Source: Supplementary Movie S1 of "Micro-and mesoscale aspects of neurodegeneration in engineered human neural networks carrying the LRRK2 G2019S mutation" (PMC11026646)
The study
The authors grow human iPSC-derived neural stem cells into cortical neuron networks in microfluidic devices whose cell chambers are linked by narrow axon tunnels. They compare cells homozygous for the Parkinson's-linked LRRK2 G2019S mutation with isogenic healthy controls, at baseline and after kainic acid or sham (PBS) treatment, about 15 days after seeding.

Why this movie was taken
It is one of two example live series used to make kymographs of mitochondrial movement. The file has no caption, so whether this network is mutant or control is not known; it is probably a baseline recording, but this is not stated. The single greyscale channel is TMRM, a dye taken up by active mitochondria with intact membrane potential. Each series spans four parallel tunnels, horizontal here. Live confocal imaging at 37 °C, one image per second for 1 min (60 frames). No scale bar or clock is printed.

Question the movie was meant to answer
Do the mitochondria in the neurites inside the tunnels move, and if so what fraction, how fast and in which direction?

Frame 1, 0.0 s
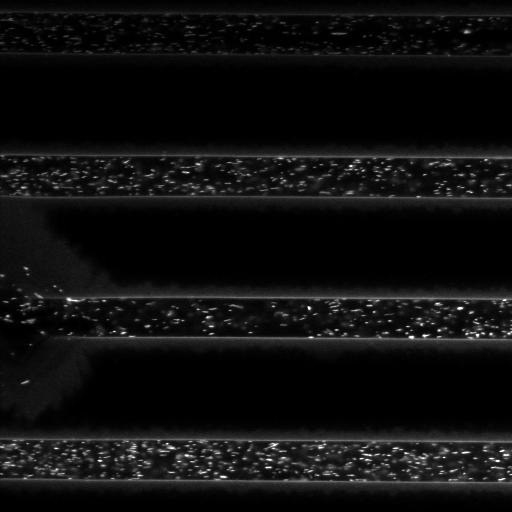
Human cortical neurons have threaded bundles of neurites, probably mostly axons, through these four tunnels, and the dye shows only their energised mitochondria. TMRM accumulates where the inner membrane is charged, so each short bright rod or dot is an organelle, or a small cluster, able to make ATP; the neurites and any depolarised mitochondria stay dark. From other neurons, we know that kinesin carries mitochondria toward microtubule plus ends, outward in axons, while dynein brings them back. Miro and TRAK adaptors link them to these motors, and anchoring or local calcium can hold them in place, so many normally stay parked. LRRK2 G2019S has been reported to delay Miro removal and disturb this traffic, though this network's genotype is unknown.

At the start, all four bundles hold many polarised mitochondria, mostly separate and often elongated along the tunnel, as expected inside thin, aligned neurites. The lowest bundle is the most crowded, while the third is sparser near its flared mouth, where a few mitochondria lie in neurites fanning out. The top bundle's dimmer mitochondria could reflect focus or dye loading rather than weaker membrane potential. One frame cannot separate moving from parked mitochondria; the next minute tests that.

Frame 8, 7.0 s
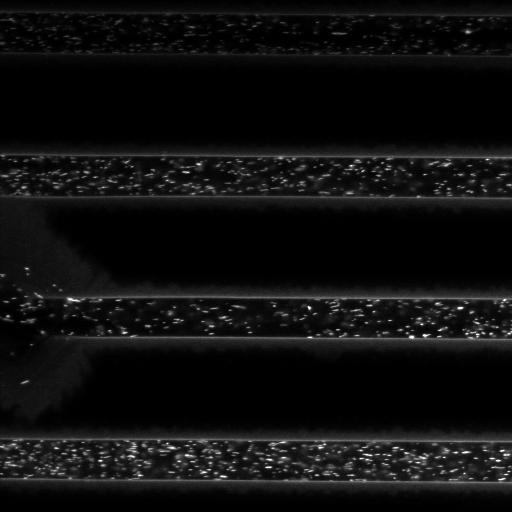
Most of these mitochondria stay parked, but motors are already carrying a few in both directions: about 20 make steady runs during these seven seconds, 11 away from the third tunnel's mouth and 9 toward it. The clearest leaves the stacked rods midway along the third bundle. Its bright top rod slides away from the mouth by nearly two organelle lengths, while the rods beneath it stay. Deeper in the same bundle, a fainter elongated mitochondrion runs toward the mouth for roughly four of its lengths, past parked neighbours that do not shift. Only a motor pulling one organelle along its own microtubules explains that; sliding of the whole bundle would move the neighbours too.

The long mitochondrion in the top bundle, the bright pair in the third and the lone rod outside its mouth keep their places. Such organelles are probably anchored, as by syntaphilin tethering, paused or in a motor tug-of-war, and TMRM cannot tell these apart. Parked and moving mitochondria alike keep their TMRM signal, so immobility here does not reflect widespread depolarisation.

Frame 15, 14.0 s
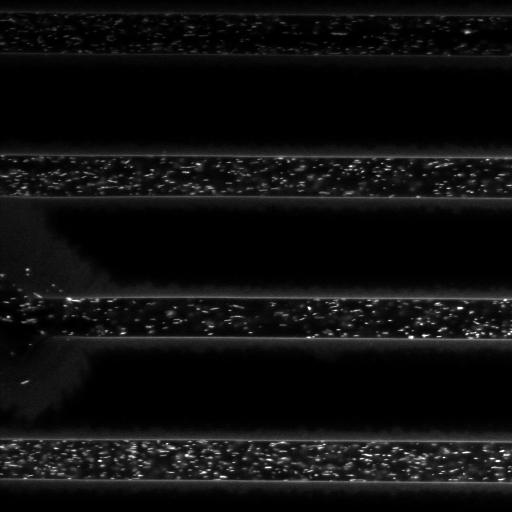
A small population of mitochondria keeps travelling while most remain parked: about 11 run in these seven seconds, five away from the third tunnel's mouth and six toward it. In the third bundle, the faint elongated runner keeps heading for the mouth at about one tenth of a tunnel width per second. If the tunnels are about 10 µm wide, as in another multinodal device (PMC11522409), that is near 1 µm/s, a motor-driven speed. The bright rod that left the stack continues the other way until it lies beside the bright pair, so neighbouring neurites in one bundle carry cargo in opposite directions.

Just inside the mouth, a bright mitochondrion against the upper wall starts moving toward the mouth, while others nearby stay. The lowest bundle also carries clear runners in spite of its crowding, including one crossing it toward the mouth at a similar speed.

The bright pair, the lower rods of the stack and the lone rod outside the mouth hold still, so these movements are not a shift of the whole bundle. Tethering of the parked ones is a guess, because an organelle this size would drift very little in crowded axoplasm even without an anchor.

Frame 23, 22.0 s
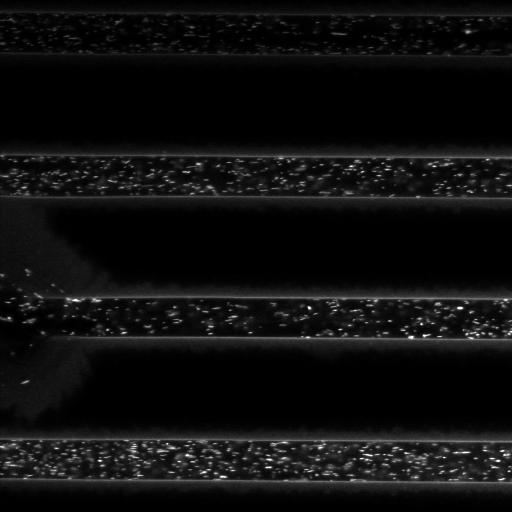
Individual mitochondria now show stop-and-go transport, with pauses and a reversal, against a mostly parked background. In the third bundle, the faint runner heading for the mouth slows at about 16 s and almost stops among parked mitochondria. The bright rod that had travelled away from the mouth halts near the pair at about 16 s and then turns back. A reversal in place suggests that opposing motors, kinesin and dynein, share this organelle, though the movie labels neither. Meanwhile a small mitochondrion arrives on top of the stacked rods at about 18 s and parks there. In zebrafish axons, stationary mitochondria raise the chance that a passing one pauses (PMC6579510), which could be happening here.

Along the upper wall just inside the mouth, one mitochondrion has been running steadily toward the mouth, and by 22 s it overlaps a neighbour. This directed run explains the new brightness there better than a focus change.

About 11 mitochondria run in this interval, six away from the mouth and five toward it. The parked majority, including the pair and the lower stacked rods, keep their places and TMRM signal.

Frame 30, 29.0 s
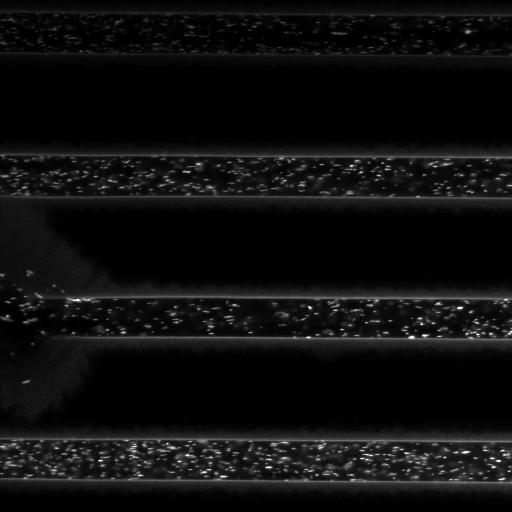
A mitochondrion finishes a directed run at the third tunnel's mouth: the bright one moving along the upper wall travels on toward the mouth and reaches the cluster there at about 29 s, leaving a fainter neighbour behind. Over about 20 s it has covered roughly four organelle lengths, while mitochondria beside it stayed within a fraction of a length, so motor transport fits better than flexing of the neurites. The nearly continuous streak that results is probably several organelles lying close together, not fusion. The mitochondria in the fanned-out neurites just outside show no shared shift.

Deeper in the bundle, the faint runner resumes toward the mouth at about 25 s after its near stop, and the bright rod that reversed settles back above the pair. So some mitochondria that look parked for several seconds are only pausing. About 12 run in this interval, four away from the mouth and eight toward it.

Most others, including the stacked rods, stay parked and polarised. The lone rod outside begins to dim at about 26 s while its surroundings do not, so it may be leaving focus or losing membrane potential.

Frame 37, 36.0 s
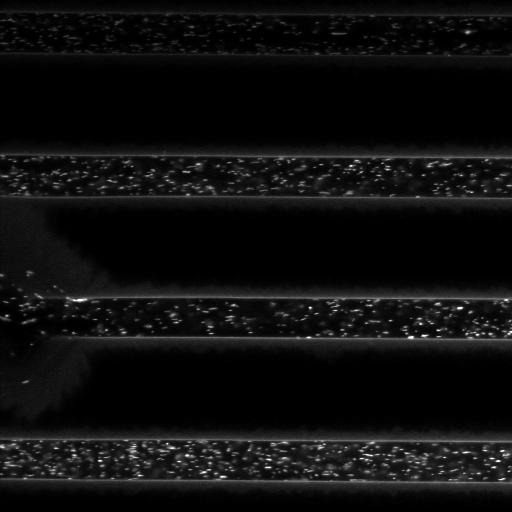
Directed transport continues in both directions beside the parked population, with about 13 runs in this interval, six away from the third tunnel's mouth and seven toward it. The faint runner in the third bundle covers nearly another tunnel width toward the mouth and closes on the bright pair. In the opposite direction, the small mitochondrion that had parked on the stacked rods for more than ten seconds leaves at about 31 s and soon approaches the same pair. Its long stop shows that stillness over ten seconds need not mean a permanent anchor.

Several bright mitochondria along the bundle's lower wall do not hold quite still: they have crept away from the mouth at a similar rate, by most of an organelle length since the start in the deeper ones, while nearby organelles stay put. Such slow, shared creep suggests sliding or stretching of a neurite along that wall rather than separate motor runs.

At the mouth, the mitochondria along the upper wall gather into a shorter, brighter streak, now that the newcomer lies against them. The lone rod outside keeps fading, to about 70% of its earlier peak, while most parked mitochondria keep their TMRM signal.

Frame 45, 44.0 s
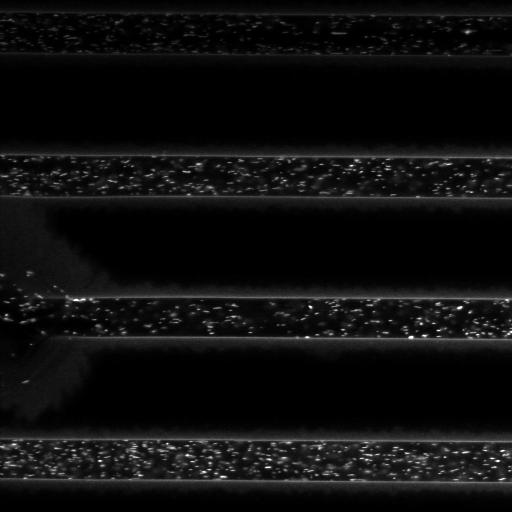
Parked and moving mitochondria pass close to each other here: the faint runner in the third bundle passes the bright pair between about 38 and 42 s and reaches the stacked rods by 44 s. Neither group is carried along, so the runner probably moves in its own neurite or on a free track beside them. Fewer mitochondria run now, about nine in this interval, three away from the mouth and six toward it.

At the third tunnel's mouth, the nearly continuous streak along the upper wall persists to about 39 s, then resolves from about 41 s into separate bright spots, the leading one slightly farther into the tunnel. The streak was therefore probably several close neighbours rather than one fused organelle, and their separation need not mean fission. The leading spot moves by less than its own length, so a short motor step and slack in the neurite are both possible.

Midway along the same bundle, an elongated mitochondrion near the upper wall looks longer from about 38 to 41 s and compact again by 42 s without travelling, probably because one end or an adjoining organelle drifts in and out of focus. Most other mitochondria keep their places and TMRM signal.

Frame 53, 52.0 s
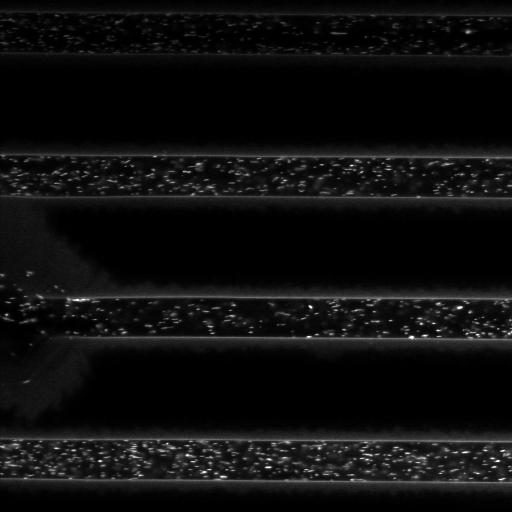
The longest visible run in the third bundle continues: the faint runner leaves the stacked rods behind and travels about another tunnel width toward the mouth by 52 s, still polarised enough to hold TMRM. The small mitochondrion that had earlier left the stack runs on in the opposite direction, past the bright pair, and stops at about 51 s. Its alternation of runs and stops fits motors that repeatedly disengage or are held. About nine mitochondria run in this interval, four away from the mouth and five toward it, beside a parked majority.

Bright mitochondria along the lower wall have now crept away from the mouth by nearly one organelle length since the start. They lie far apart along the tunnel but move at a similar rate, while closer neighbours stay still, so a neurite that slides or stretches along that wall is more likely than separate motor steps.

At the mouth, the mitochondria along the upper wall still jostle without leaving for the tunnel. The lone rod outside is now at little more than half its early peak. Widespread depolarisation is unlikely, since parked mitochondria elsewhere have lost only about 5%; it could have left focus or depolarised on its own.

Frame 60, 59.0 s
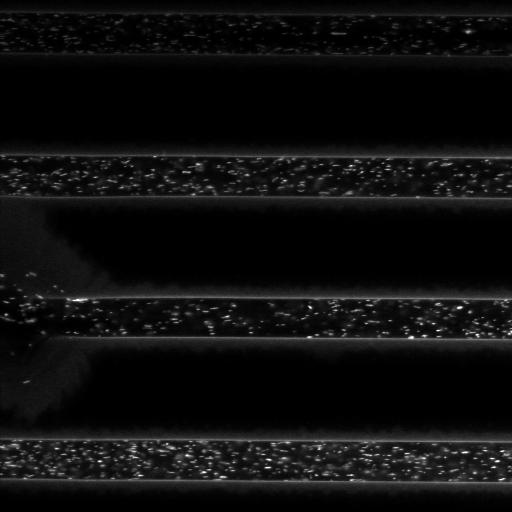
Across the full minute, these neurites kept most mitochondria parked while moving a few percent at a time in both directions. I count roughly 47 separate runs, 22 away from the third tunnel's mouth and 25 toward it, so there is no clear preferred direction. The faint runner in the third bundle reached the stretch near the mouth at about 56 s, after covering nearly six tunnel widths, and one in the lowest bundle went almost as far. Only about six mitochondria ran in these last seven seconds against 20 in the first seven. Dimming of the dye is too slight to hide them, so transport may be slowing, perhaps through light exposure, or a few long runs may simply have ended.

At the third tunnel's mouth, the mitochondria along the upper wall draw together again by about 56 s and stay without entering the bundle, a small back-and-forth shift that slack neurites or short motor steps could both produce.

The lone rod outside stays at little more than half its early peak and does not recover clearly. Defocus and its own depolarisation remain possible, because most parked mitochondria lost only about 7%. None of this reveals the LRRK2 genotype.

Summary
Neurites run along four tunnels and carry mitochondria that TMRM shows to be energised. In other neurons, kinesin and dynein move these organelles along microtubules, while anchors hold many in place to supply ATP and buffer calcium. Both states are visible here. Most recognisable mitochondria kept their positions within a fraction of their length from 0 to 59 s and lost only about 7% of their TMRM signal. Beside them, a few percent at a time ran steadily, some toward the third tunnel's mouth and some away from it. I saw no clear fission or fusion.

In the third bundle, a faint elongated mitochondrion travelled nearly six tunnel widths toward the mouth, nearly stopping at about 16 to 25 s. A bright rod left the stacked rods, ran away from the mouth and turned back at about 16 s. A small mitochondrion arrived on the stack, parked for more than ten seconds and ran on from about 31 s. At the mouth, one ran along the upper wall and joined a cluster at about 29 s; that cluster loosened from about 41 s and gathered again by 56 s.

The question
Yes, mitochondria move. About 6 to 20 made steady runs in each stretch of seven or eight seconds, among more than 500 visible ones, so roughly 1 to 4% were running at any time. This is a minimum, because slow, faint and hidden movers are missed. Runs were balanced: roughly 47 in the minute, 22 away from the third tunnel's mouth and 25 toward it. All four bundles carried runs both ways. With cell bodies out of view, these directions cannot be named anterograde or retrograde.

Typical run speed was about 0.07 tunnel widths per second, and the longest run averaged 0.1. No scale is printed; if the tunnels are about 10 µm wide, as in another multinodal device (PMC11522409), these are about 0.75 and 1 µm/s, close to the 0.6 to 0.8 µm/s of fast runs in zebrafish axons (PMC6579510). Genotype cannot be inferred.

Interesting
First, runs became rarer, from about 20 in the first seven seconds to 6 in the last seven. Dimming does not explain this, but the numbers are small and one movie cannot show a cause, so confidence is moderate. Repeating the series at lower light and for longer would test phototoxicity.

Second, several mitochondria far apart along the lower wall of the third bundle creep away from the mouth at a similar rate, by nearly one organelle length in the minute, while neighbours stay still. A neurite may be sliding or stretching. I am fairly sure of the creep, not its cause. A membrane label with fixed landmarks, then actomyosin inhibition, would test this.

Third, moving mitochondria stop beside parked ones, as the small one did on the stacked rods. Parked organelles may act as roadblocks, as reported in zebrafish axons (PMC6579510), but in a bundle the two may lie in different neurites. Sparse labelling of single axons with a mitochondrial marker would settle it.

